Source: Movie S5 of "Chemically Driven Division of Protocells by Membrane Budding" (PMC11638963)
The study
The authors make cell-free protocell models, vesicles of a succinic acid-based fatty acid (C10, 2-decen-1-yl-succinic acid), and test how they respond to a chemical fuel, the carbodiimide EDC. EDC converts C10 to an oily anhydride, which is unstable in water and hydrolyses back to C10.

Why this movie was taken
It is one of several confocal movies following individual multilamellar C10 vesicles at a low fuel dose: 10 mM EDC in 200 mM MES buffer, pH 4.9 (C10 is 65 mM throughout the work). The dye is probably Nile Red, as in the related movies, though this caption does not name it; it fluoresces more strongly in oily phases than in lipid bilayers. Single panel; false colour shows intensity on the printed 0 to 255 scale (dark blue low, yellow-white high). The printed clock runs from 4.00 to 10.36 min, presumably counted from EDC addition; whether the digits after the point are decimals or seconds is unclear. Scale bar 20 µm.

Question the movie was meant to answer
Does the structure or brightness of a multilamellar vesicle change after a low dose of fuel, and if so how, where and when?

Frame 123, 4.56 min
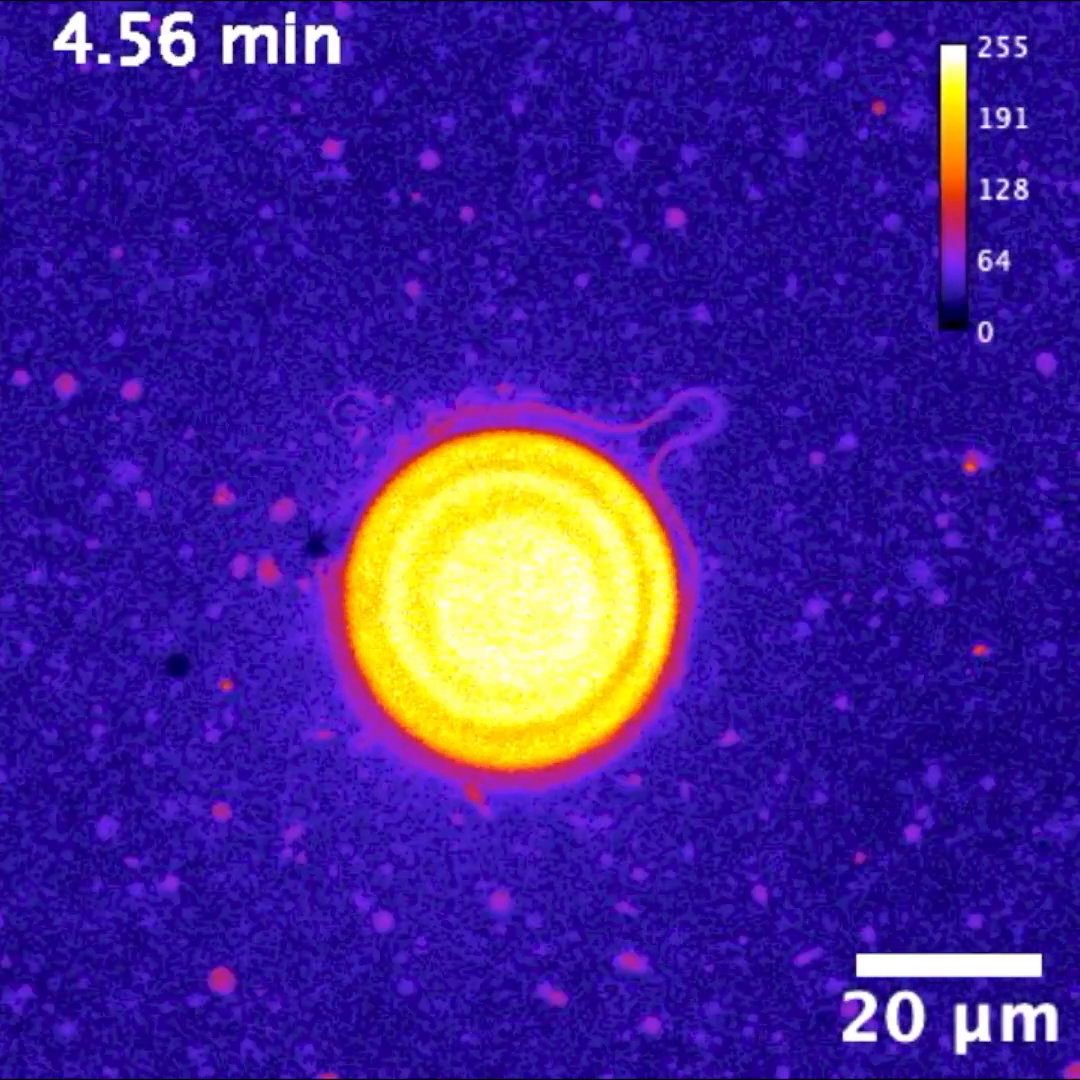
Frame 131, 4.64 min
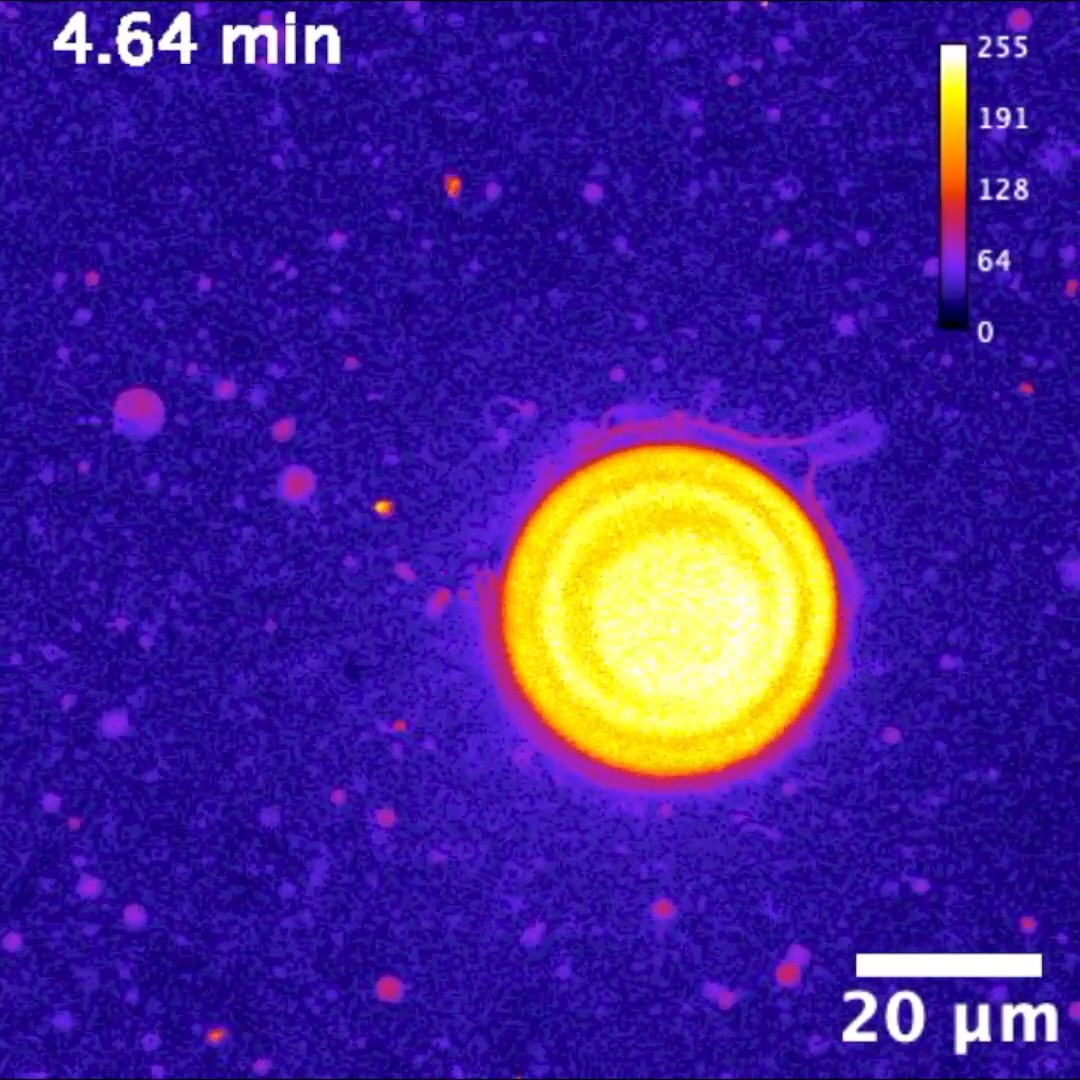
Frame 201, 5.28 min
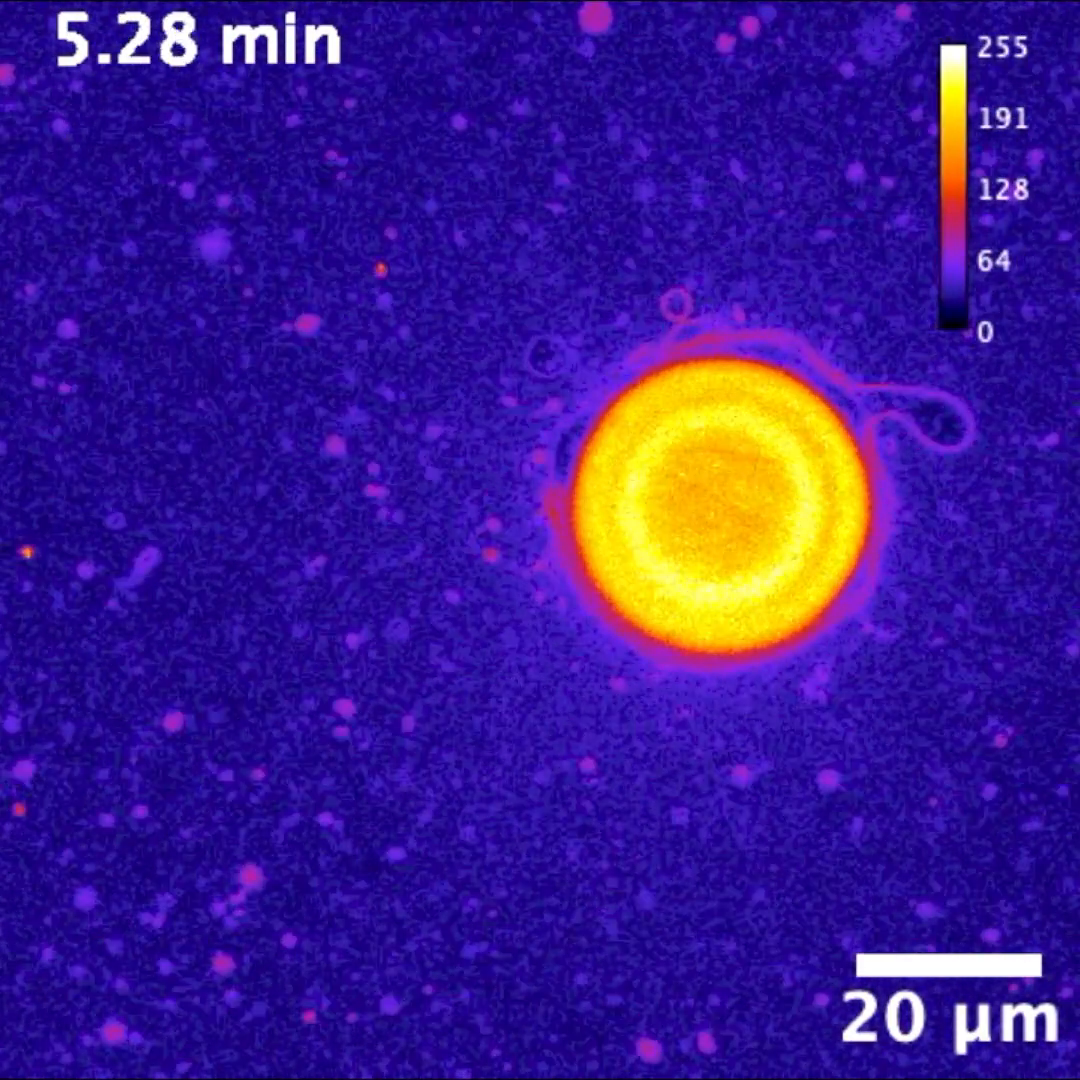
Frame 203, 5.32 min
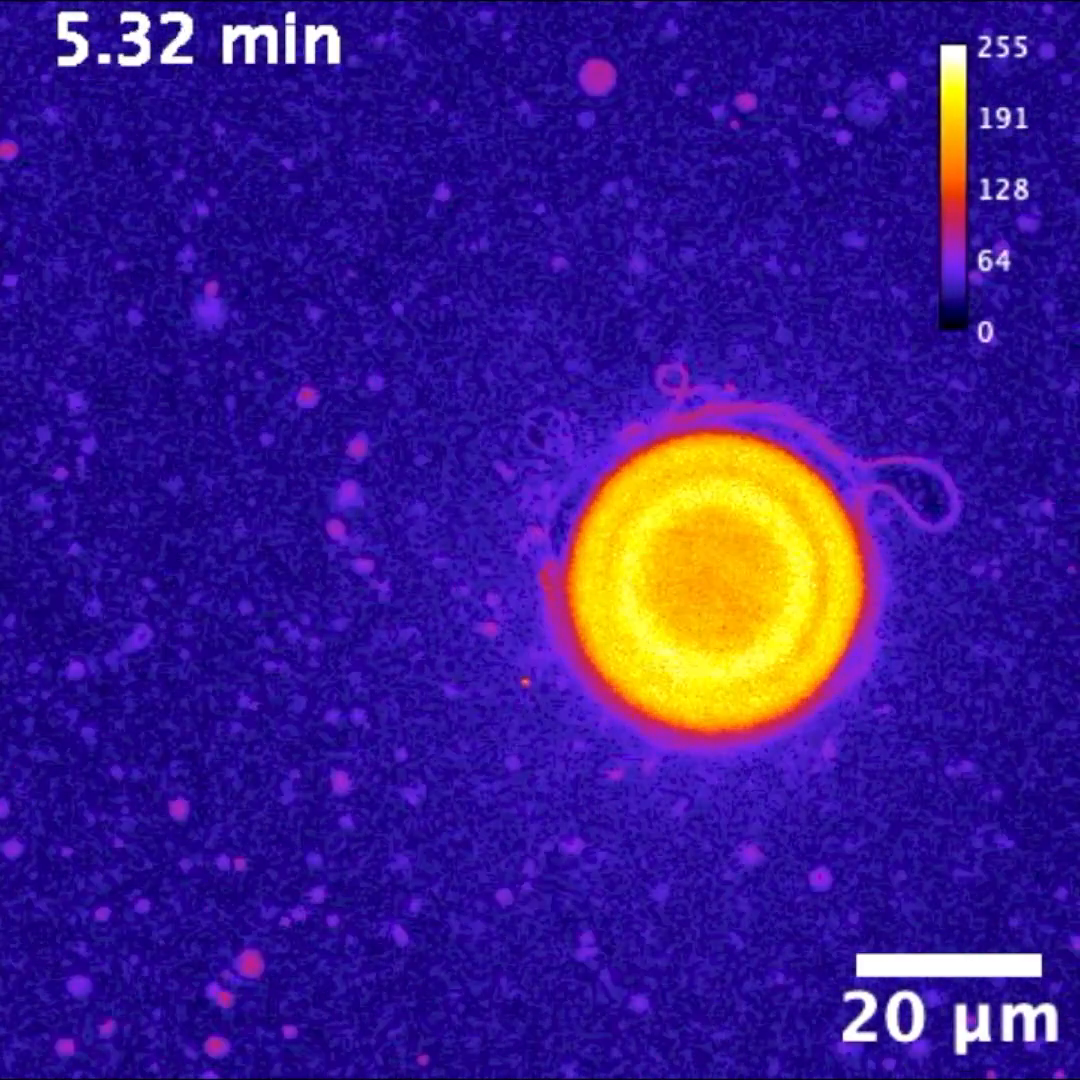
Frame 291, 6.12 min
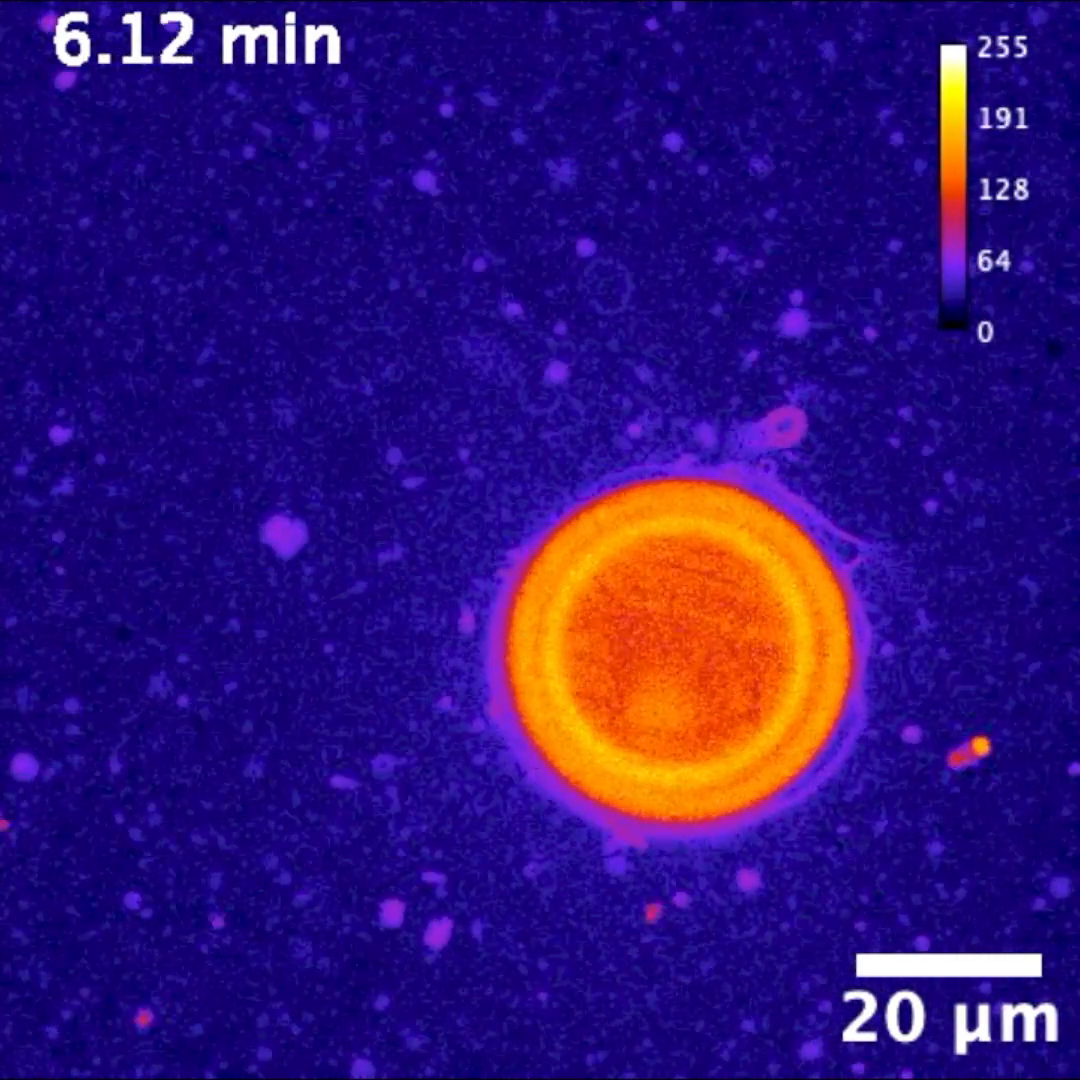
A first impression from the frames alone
Inner ball appears to roam along the cavity wall and come back. Seen: at similar section widths the ball's profile changes greatly. It is about 17 µm in a 36 µm section at 4.56 min, absent at 33 µm by 5.26, about 5 µm in a 35 µm section near 8.16, and about 20 µm in a 37 µm section at 9.66. Taking spheres of about 49 and 28 µm, I estimate the ball's centre lies about 5-6 µm toward the shallow side at 4.56 min, 1-2 µm at 6-7 min and 5-7 µm again after 9.6 min. Its sideways offset changes the opposite way, from about 1-2 to 6 to 3-4 µm. The total offset stays near 6 µm, close to the free space in the cavity, as expected for a ball pressed against the wall and changing direction. From 4.7 to 5.6 min the surface finger keeps nearly the same position while the core moves, which favours motion of the ball inside the shell over rotation of the whole vesicle. That implies a gap fluid enough to let a large lamellar body move, already early when it was still bright.

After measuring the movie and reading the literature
Loose inner ball shifts inside a fuelled vesicle
In one layered fatty-acid vesicle given a small dose of chemical fuel, the large inner ball changed its place inside the shell, moving off to one side and later back towards the middle of the view, but how far it moved in depth, and why, remains uncertain.

What could not be tested comes first. This is one vesicle, with no z-stack, no unfuelled control, no mark on the thick shell and no stated direction of gravity. None of the five other movies opened repeats the behaviour clearly.

The vesicle has a thick layered shell, a darker cavity and a bright inner ball. Because the operator keeps refocusing, I compared the ball only at equal shell widths. At 37-38.5 µm its section goes from 5 µm or nothing shortly after 6 min, to 13-14 µm near 8 min, to about 20 µm near 9.8 min. Shell (about 49.5 µm) and ball (28 µm) keep their full widths. More directly, near the equator the ball's sideways offset falls from 7.4 to 4.3 µm between 6.3 and 9.4 min, partly at a constant 49.1 µm section. The early move is visible too: at a constant 35 µm the ball slides to the lower right, then down. At 34.1 µm it is obvious in frame 175 and absent in frame 271. The ball therefore moved relative to the shell outline.

The reader's fuller story, rolling along the wall and returning, is less secure. A sphere model gives a combined offset near 7 µm for most of 6.3-9.7 min, as contact with a wall would. But the sideways offset rises again after 10 min, the combined value strays between about 5.7 and 9 µm, and before 4.5 min no gap is seen at all. The first move may be detachment, so 'comes back' is unproven.

Whole-vesicle rotation was tested with two outer satellites. Rigid tilting should carry the upper one deeper; it went shallower instead, and hardly turned. That speaks against rigid rotation. Yet both satellites shift the same way as the ball relative to shell width, and they are loosely attached. A change of shell shape could mimic part of the depth signal, though not the sideways motion at fixed width. Shell and ball turning inside a loose outer membrane also remains possible. The surface finger that the reader relied on drifts by itself.

Gap fluidity, fuel dependence and driving force are inferences. Late settling is possible but would not explain the early departure. In Movie S6 off-centre bodies change place, but so does its outer lobe; S3 and S4 look concentric.

The paper describes outer budding only. Figure S16 prints stills of this vesicle in which the ball vanishes and reappears, without comment. Movable bodies inside nested vesicles are known (PMC3501477). What is left as new is one measured displacement of a large lamellar core in a fuelled vesicle, of modest interest.

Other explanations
1. Refocusing alone: cannot change d at the same D, nor the lateral offset at D 35.0 or at D 49.1. About 3% late. Early, if the shell radius was then near 19 µm (never imaged at the equator), scanning could explain the disappearance between 167 and 191, though not the sideways shift.
2. Simple rigid rotation with a fixed eccentric ball: tilting the ball 28 degrees towards the objective (8.2 to 9.7 min) should push top-side satellite B deeper. Instead its best focus goes from about D 44-46 to about D 40-42, that is shallower, with azimuth only -85 to -80 degrees. Satellite A drifts 26 degrees in plane. Rigid rotation is not supported, but the satellites are loose: B's radius shrinks from about 33 to 25.5 µm over the movie, so they are poor marks. Shell plus ball turning inside a loose outer membrane: about 20%.
3. Common shift: satellite A's visible range also goes from D below about 40 (6.6 min) to below about 36-37 (9.7 min). Ball and both satellites all appear shallower relative to the shell width. A change of shell shape on the near side could therefore mimic part of the axial return. It would not give the lateral shift at D 49.1. About 20% for the axial part.
4. Gap opening, not roaming: before 4.5 min no dark gap is seen (gap/ring 1.01, falling to 0.84). The first move may be detachment, so 'comes back' is unproven. About 35-40%.
5. Opposite hemispheres: background, outer loops and uninterrupted widths argue for the same side. About 3%.
6. Size change of the ball: excluded after 6.3 min only.

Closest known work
Nearest opened apart from the source: PMC3501477 (passages). Same: movable inner vesicles within an outer vesicle; 'spatial rearrangements' hindered confocal analysis; dense inner vesicles used as settling cargo. Differs: phospholipid, sucrose-loaded, many small inner vesicles, no fuel, no path followed.
PMC11638963 (source, opened): same vesicle; reports budding only.
PMC10582082 (passages opened): fuelled coacervate droplets hollow into shells; no lamellar core.
PMC4021875 (not opened; listing): inner vesicles made by micromanipulation.
Left as new: only the measured displacement of a large lamellar core in one fuelled multilamellar fatty-acid vesicle. The searches listed no such report, but covered only titles and abstracts of open papers.

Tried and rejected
The first ball fit locked onto the cavity ring in small sections, and one run gave no output; refitted inside the cavity and checked by overlay. Some refits are still false, e.g. 191, 239 and 335. Near-equatorial axial values discarded as ill-conditioned (e.g. 479, 719). The shell's dark notch rejected as a mark: it looks like a shadow of satellite A. The surface finger rejected as a fixed mark: it drifts about 22 degrees. My earlier statement that the satellites stay at the same section widths was too strong and is withdrawn: both shift towards smaller widths. Automatic centring in S3, S4 and S6 often missed, so those were judged by eye. No settling speed was modelled.

